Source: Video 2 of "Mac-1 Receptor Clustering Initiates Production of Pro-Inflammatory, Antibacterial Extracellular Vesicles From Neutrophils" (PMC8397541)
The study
The authors isolate neutrophils (PMNs) from the blood of healthy adults, stimulate the integrin Mac-1 (CD11b/CD18, complement receptor 3) with ligands that are either in solution or coated on a surface, and test the number and properties of the vesicles released.

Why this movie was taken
It shows Mac-1 in live cells on a coverslip coated with the Mac-1 ligand C3bi (50 µg/mL); a companion movie uses an albumin (BSA) coating. Cells were labelled with Alexa647 anti-CD11b (clone M1/70) before being placed on the glass. The single grey channel is this label, so brightness reports labelled Mac-1 near the glass. Imaging is TIRF with a 100x objective; the authors call it "semi-TIRF" because a perfect TIRF angle was not reached. One image every 30 s, 300 ms exposure, followed for 20 min; no clock is printed, and the file's 49 frames (about 44 distinct) do not exactly match this timing. Scale bar 20 µm.

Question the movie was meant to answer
How is Mac-1 label distributed in neutrophils on a C3bi surface, and do its pattern or brightness change over time?

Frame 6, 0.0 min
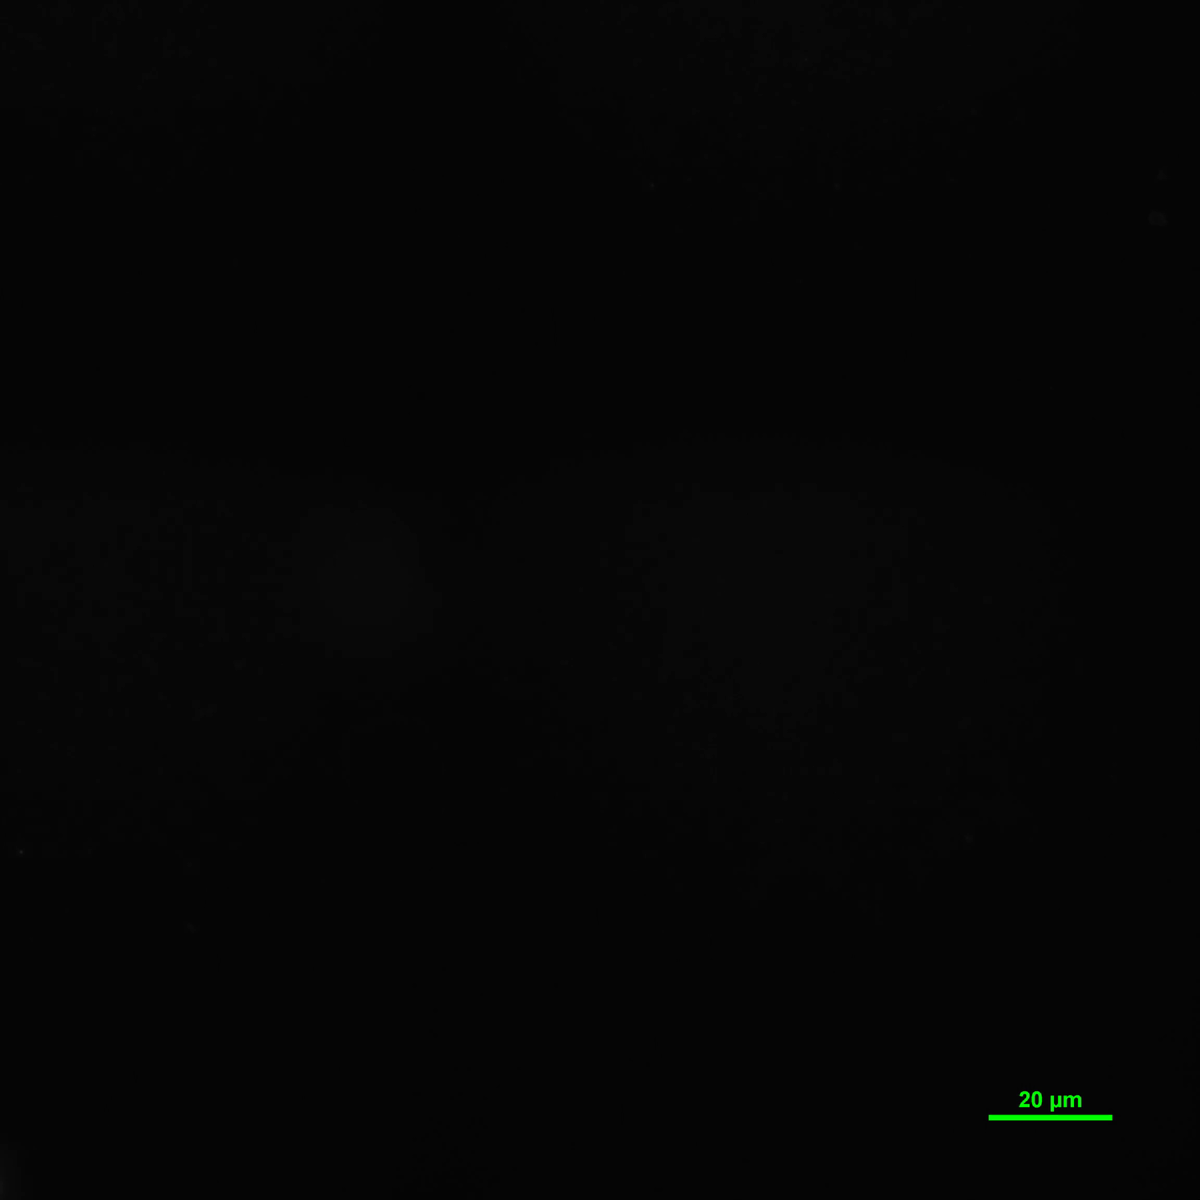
Human neutrophils carry Mac-1 (CD11b/CD18), an integrin that is largely bent and inactive at rest, with a reserve stored in granules. It binds C3bi, the complement fragment that opsonizes microbes. In other work, Mac-1 engaged by surface-bound ligand extends, clusters and links through talin and kindlin to actin, so the cell adheres, spreads and signals through Src-family kinases and Syk (PMC7930317). Here C3bi coats the glass, a flat stand-in for an opsonized particle too large to swallow. The experiment asks whether that contact reorganizes Mac-1 at the cell's underside. Because the antibody was added beforehand, it follows mainly Mac-1 already on the surface; Mac-1 delivered later from granules could go unlabelled unless free antibody remains.

At this moment no neutrophil has formed a resolvable contact with the C3bi. Even strongly brightened, the field shows no sharp footprint or Mac-1 clusters. One rounded glow, its core somewhat wider than a neutrophil, is probably a cell still settling above the glass, visible because semi-TIRF light reaches beyond the contact zone; a second glow, cut off at a corner of the field, may be another. The much broader hazes already had the same outline before these glows appeared, so they are probably uneven background rather than cells. The few tiny specks could be antibody aggregates, membrane fragments or vesicles; this label alone cannot distinguish them. This is effectively the pre-adhesion baseline.

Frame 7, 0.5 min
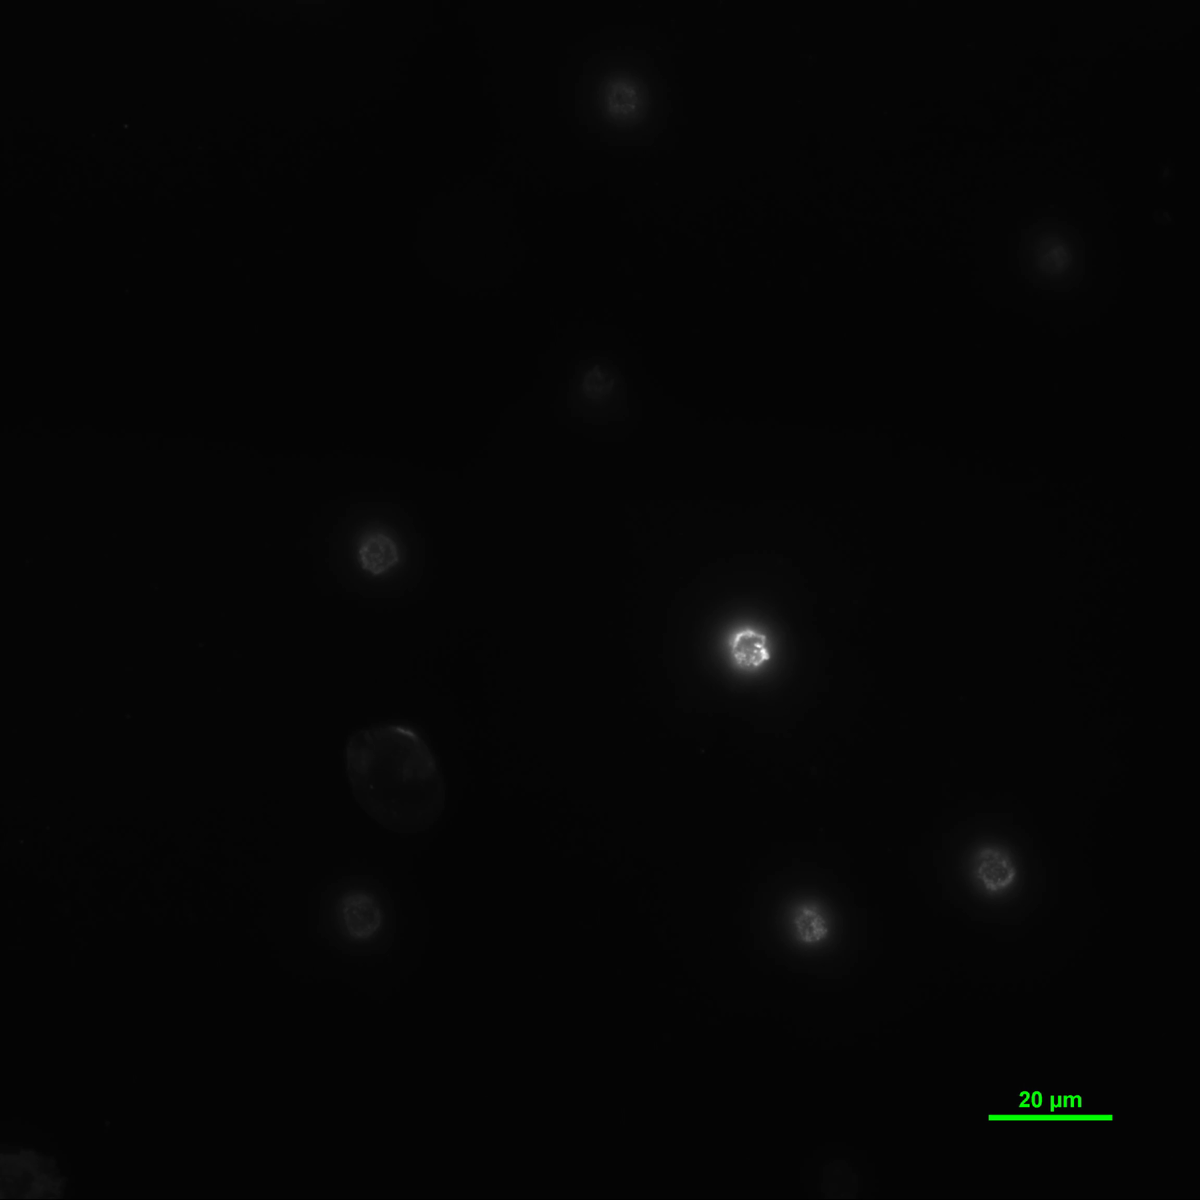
Neutrophils have now reached the C3bi surface and made their first contacts, bringing labelled Mac-1 into the illuminated layer. About eight compact footprints, roughly 5–7 µm wide, have appeared, one within about 5 µm of the earlier glow, which supports the idea that it was a settling cell. Tiny specks stuck to the glass look about as sharp as they did 30 s earlier, so a focus change is an unlikely explanation and several cells have probably settled within one interval. The brightening need not mean new Mac-1 at the surface.

Mac-1 is already uneven: the sharper footprints show a broken rim with short ridges and dots inside, most strongly in the brightest cell. C3bi binding may be gathering the integrin at the contact edge, but folds of the neutrophil's wrinkled membrane pressed near the glass would look similar. Differences between cells probably reflect contact closeness, label load or activation. Most footprints are still small and round, so spreading has barely begun, although a wider, ridged contact lies where the corner glow was. The faint, larger oval with one bright edge could be a flattened cell or a damaged ghost.

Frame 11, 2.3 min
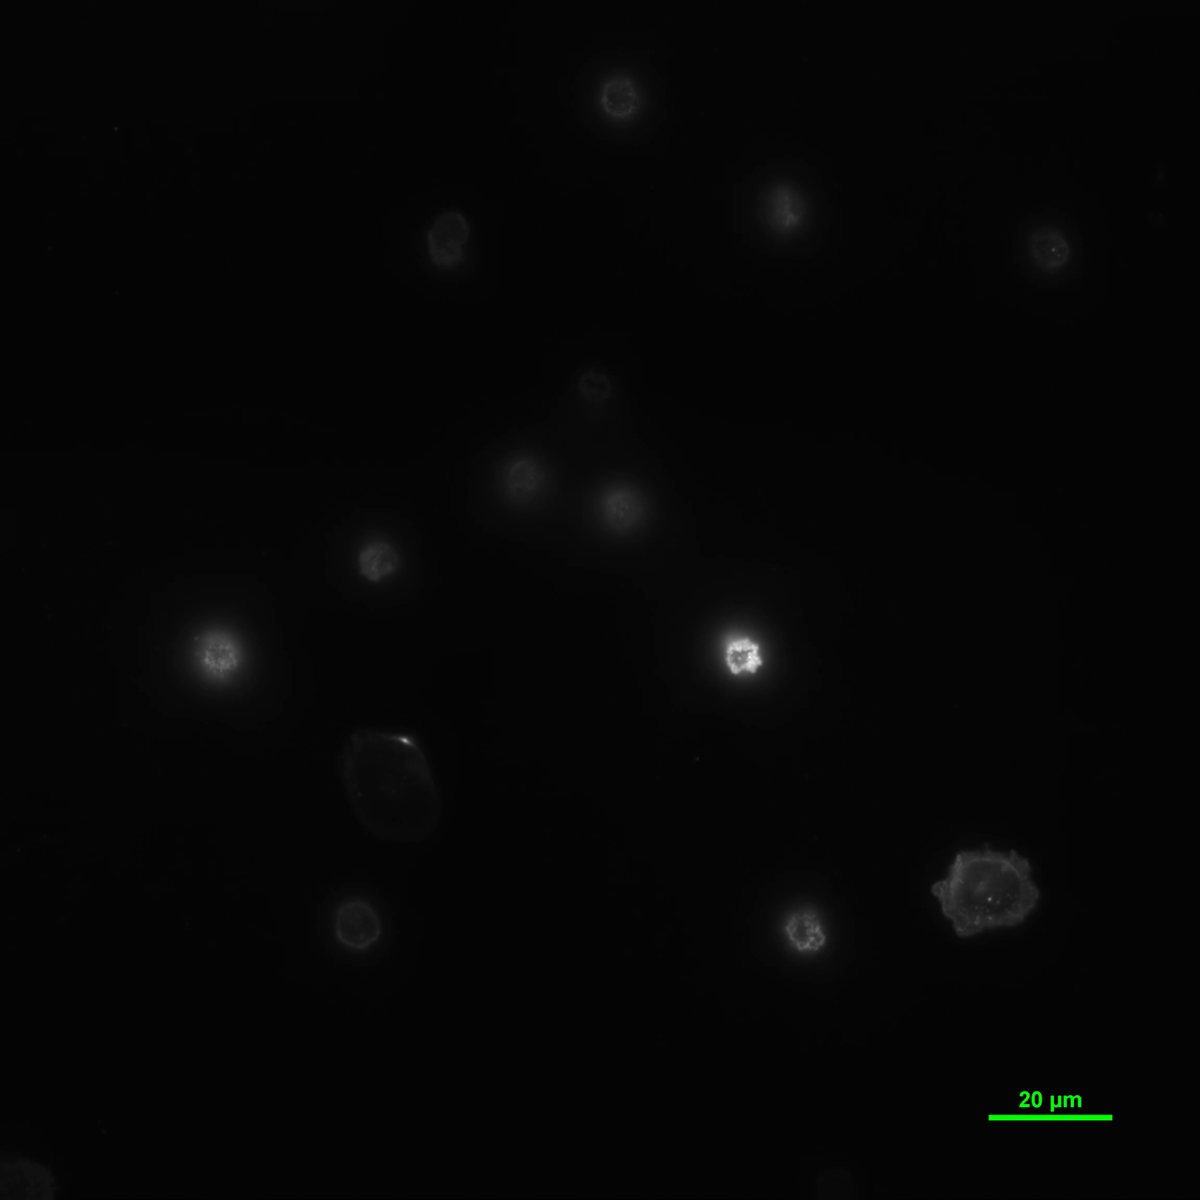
One neutrophil now commits to spreading while most neighbours remain rounded. Its footprint, compact at 0.5 min, widens from about 6.5 to 17 µm, with most growth in the first minute and little after about 1.9 min. That speed fits actin polymerization driving a thin lamella outward as membrane wrinkles unfold. Its early ridges give way to a dim, fairly even Mac-1 sheet with scattered dots, which favours folds over stable clusters for much of the first pattern. The edge then turns jagged, and an inner Mac-1 band separates the cell body from the margin, possibly marking an adhesive zone or a membrane fold.

The brightest neutrophil stays about 6 µm wide with a thickened, scalloped rim, so label intensity does not predict spreading. Activation state may decide it; M1/70 can also block C3bi binding in other work, so the label itself might restrain some cells. About five more cells have appeared, several still hazy, supporting continued settling.

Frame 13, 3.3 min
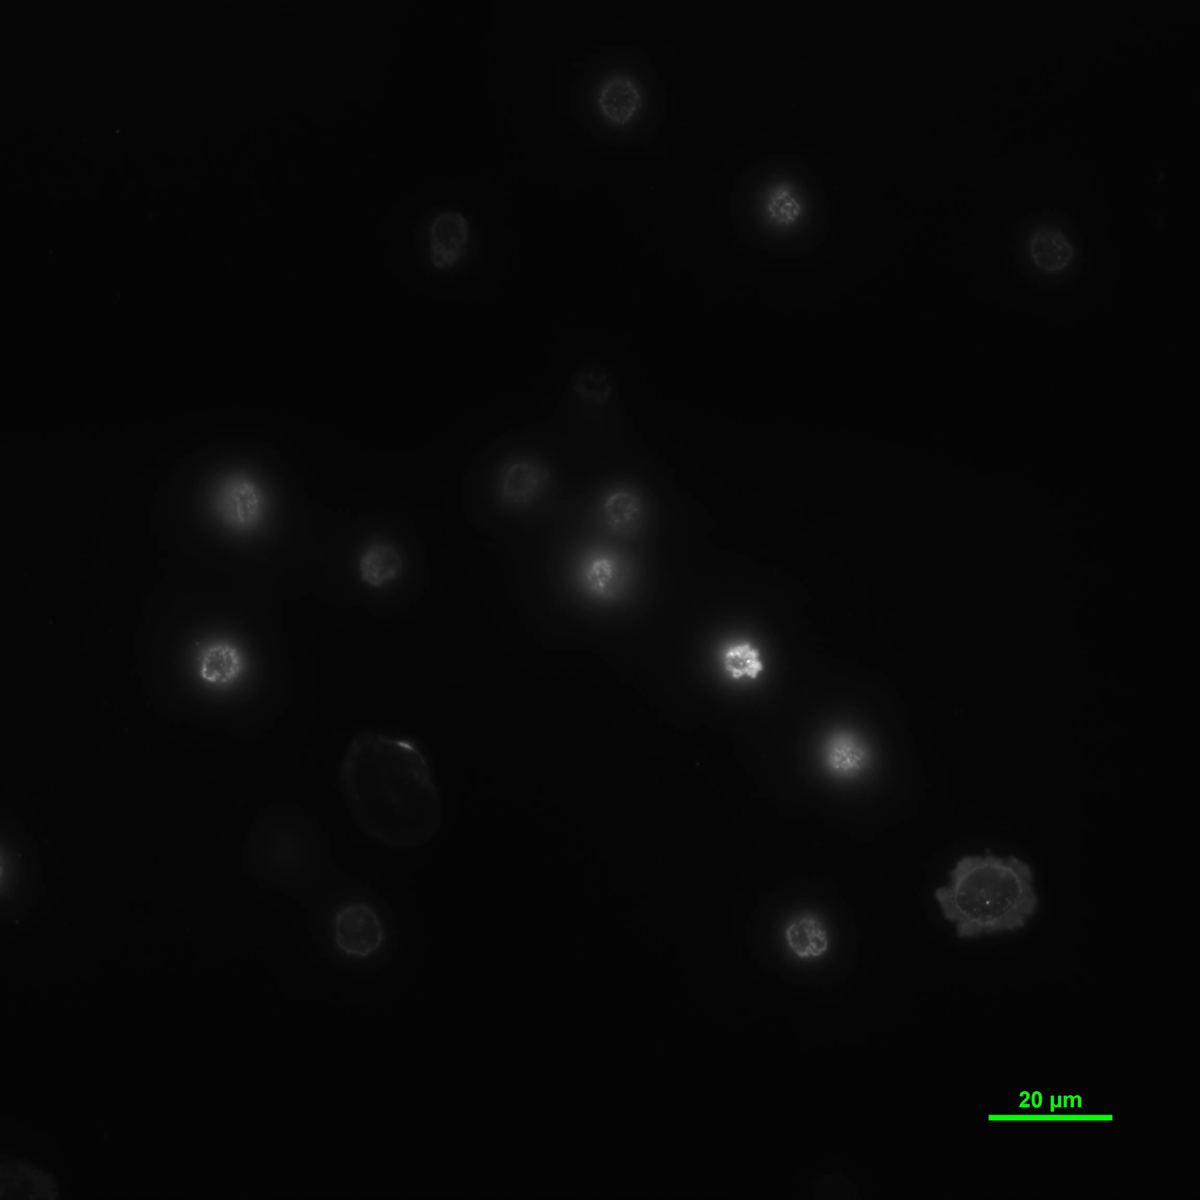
Neutrophils keep landing while those that arrived earlier bring more membrane close to the C3bi. Two new cells appear by 2.8 min and another two by 3.3 min, one only partly in view. One newcomer first shows a single Mac-1-rich ridge in a broad glow, then many fine dots 30 s later. Two cells that were hazy at 2.3 min sharpen into a dotted patch and a beaded ring. This order suggests that the tips of surface folds touch first and the body then settles; C3bi-driven Mac-1 clustering could add to the pattern, but is not needed to explain it.

The spread neutrophil stays about 17 µm wide. Its inner Mac-1 band rounds into a smooth oval about 11 µm across, outside which a dim, even lamella remains. The band probably marks the cell-body boundary, perhaps shaped by actomyosin tension. The brightest cell's dark centre fills in as its outline barely widens, so closer contact need not trigger spreading.

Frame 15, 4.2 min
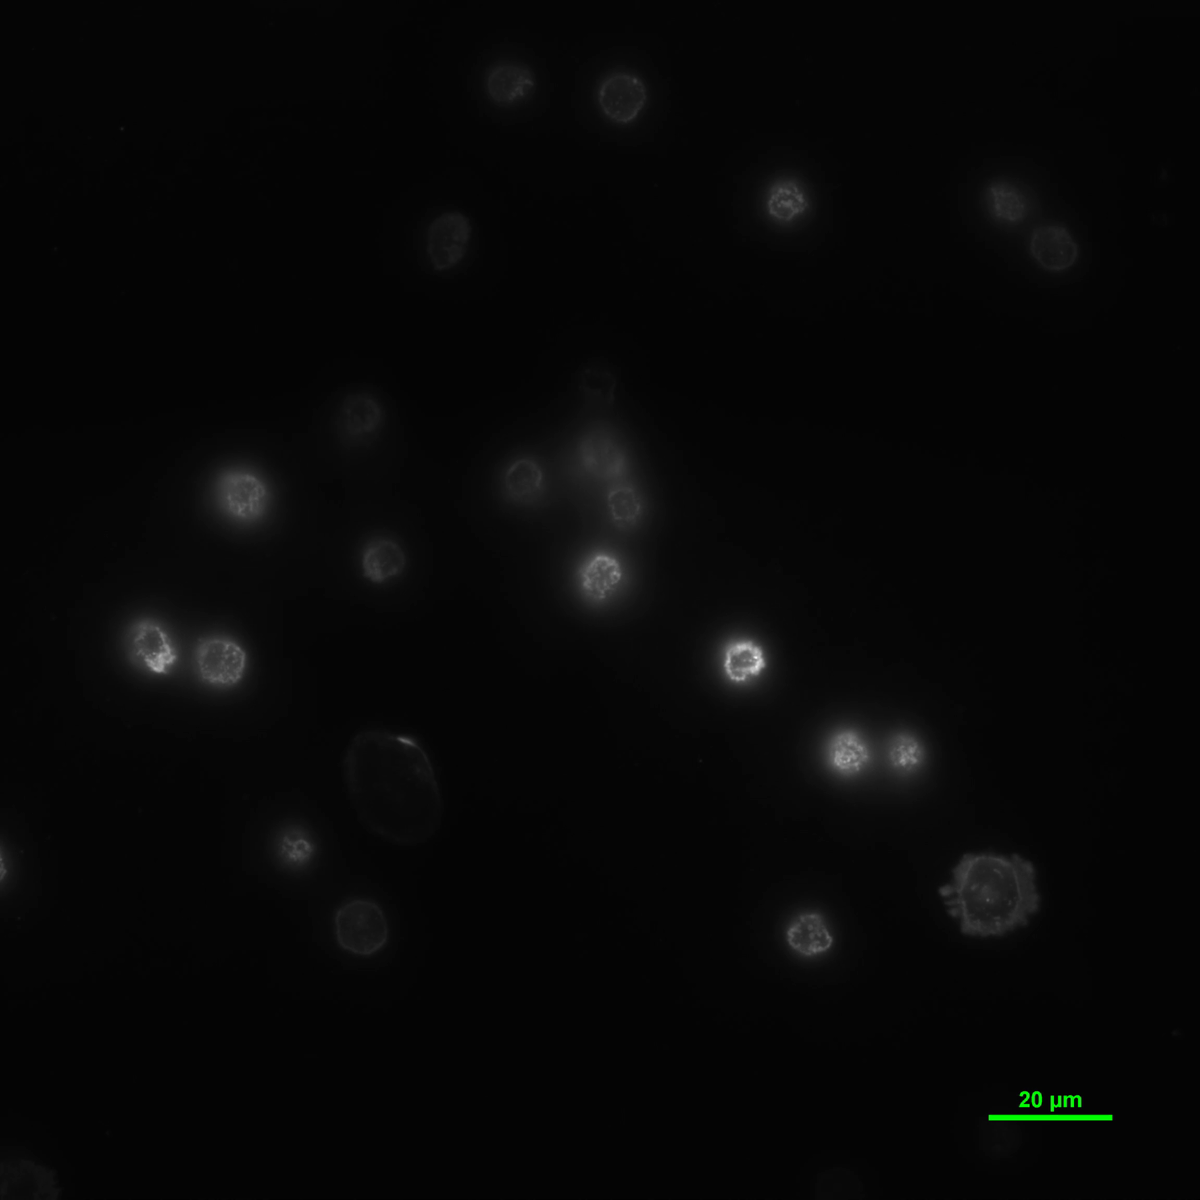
Most neutrophils are still settling and flattening modestly, and only one has spread broadly. About seven more have come into view since 3.3 min. The one beside an earlier footprint is a diffuse glow at 3.7 min and an elongated contact with a Mac-1-rich ridge 30 s later, again fitting folds pressing onto C3bi. Two earlier arrivals broaden: the central cell's narrow ridges become a network about 6–6.5 µm wide, and the cell beside the newcomer reaches about 8 µm. More membrane near the glass explains this without new surface Mac-1.

The brightest neutrophil regains a dark centre inside a bright rim, so the filling I noted at 3.3 min was temporary. Its underside may be lifting centrally, or Mac-1 may be shifting outward.

The spread neutrophil is not widening during this interval, but one side of its lamella now splits into short fingers, probably retraction fibres left where membrane withdrew between attachments, though new protrusions are possible. More Mac-1 dots appear inside its less distinct inner band, perhaps clusters, ruffles or endocytic vesicles.

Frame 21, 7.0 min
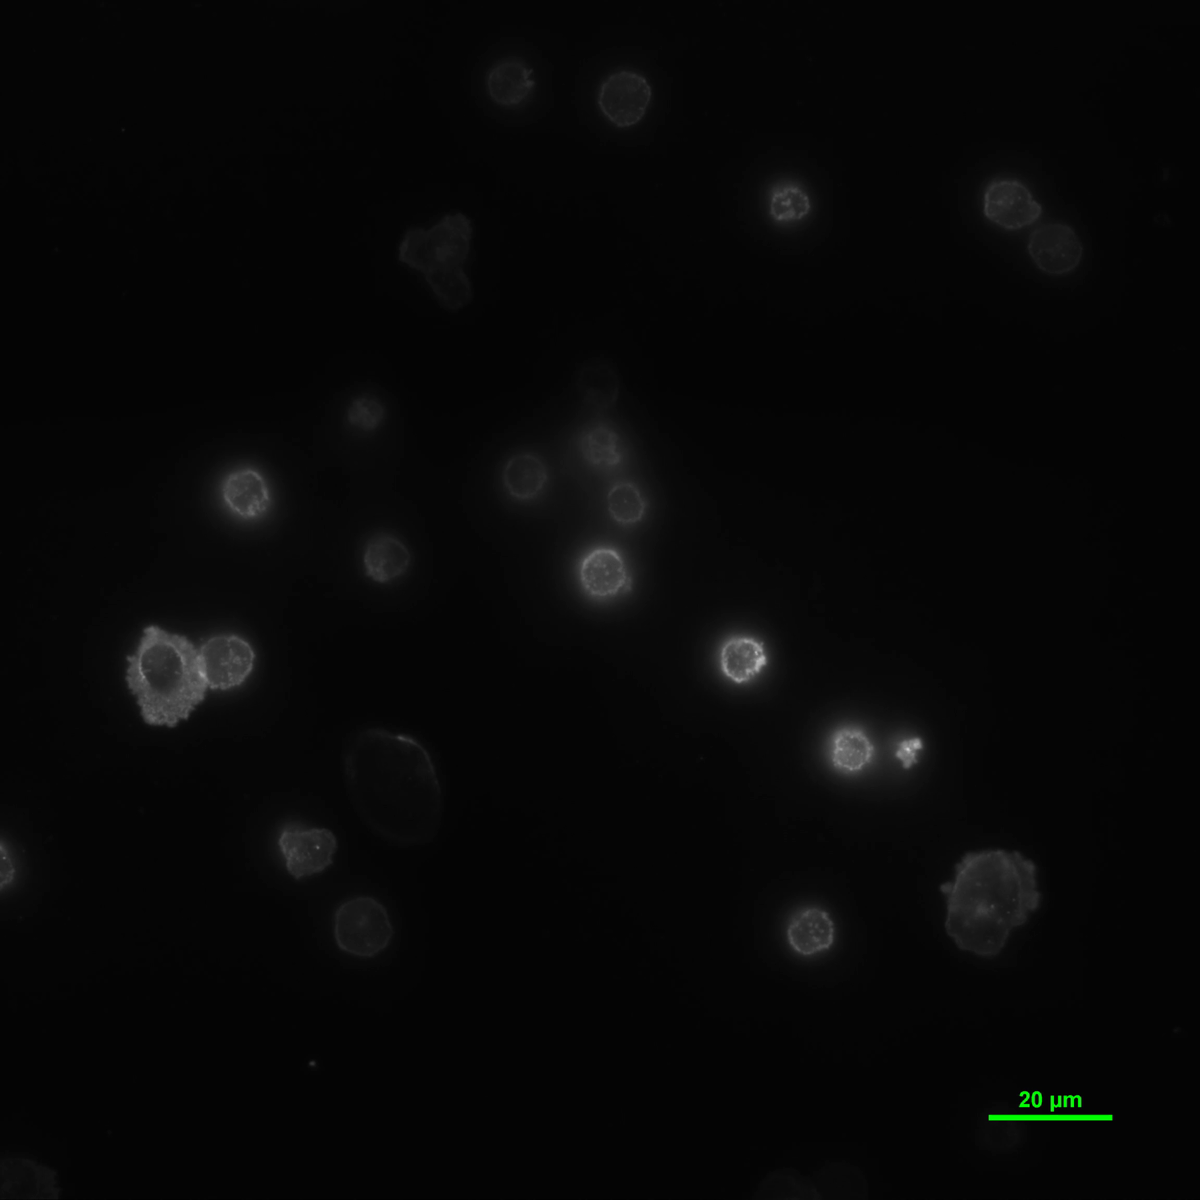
A second neutrophil now spreads on C3bi, repeating the first spreader's sequence. Its ridged contact broadens from about 8–10 µm at 4.7 min to 12–14 µm within 30 s and meets its neighbour. Its ridges give way to a fairly even Mac-1 sheet by 5.6 min, then the margin turns jagged and a dark oval opens inside a Mac-1-rich band. This again fits actin-driven unfolding, probably followed by tension and central lifting.

A dim neutrophil farther off spreads too, from about 9 to 15 µm between 5.1 and 7.0 min, with three blunt lobes, so strong label is not required. The first spreader resumes with a smooth lobe beside its fingers, while a diffuse Mac-1 patch gathers near its centre by 6.5 min: perhaps internalized integrin, or central membrane nearing the glass.

Several round cells exchange ridges for thin rims and dots. The brightest widens from about 6 to 7 µm with no gain in total label, so its Mac-1 is spread thinner. One dotted contact shrinks to a compact, bright cluster while a faint glow lingers on one side until about 6.5 min, perhaps a partly detached cell still tethered, though fragmentation is possible. Mac-1 redistributes clearly; extra surface Mac-1 is not evident.

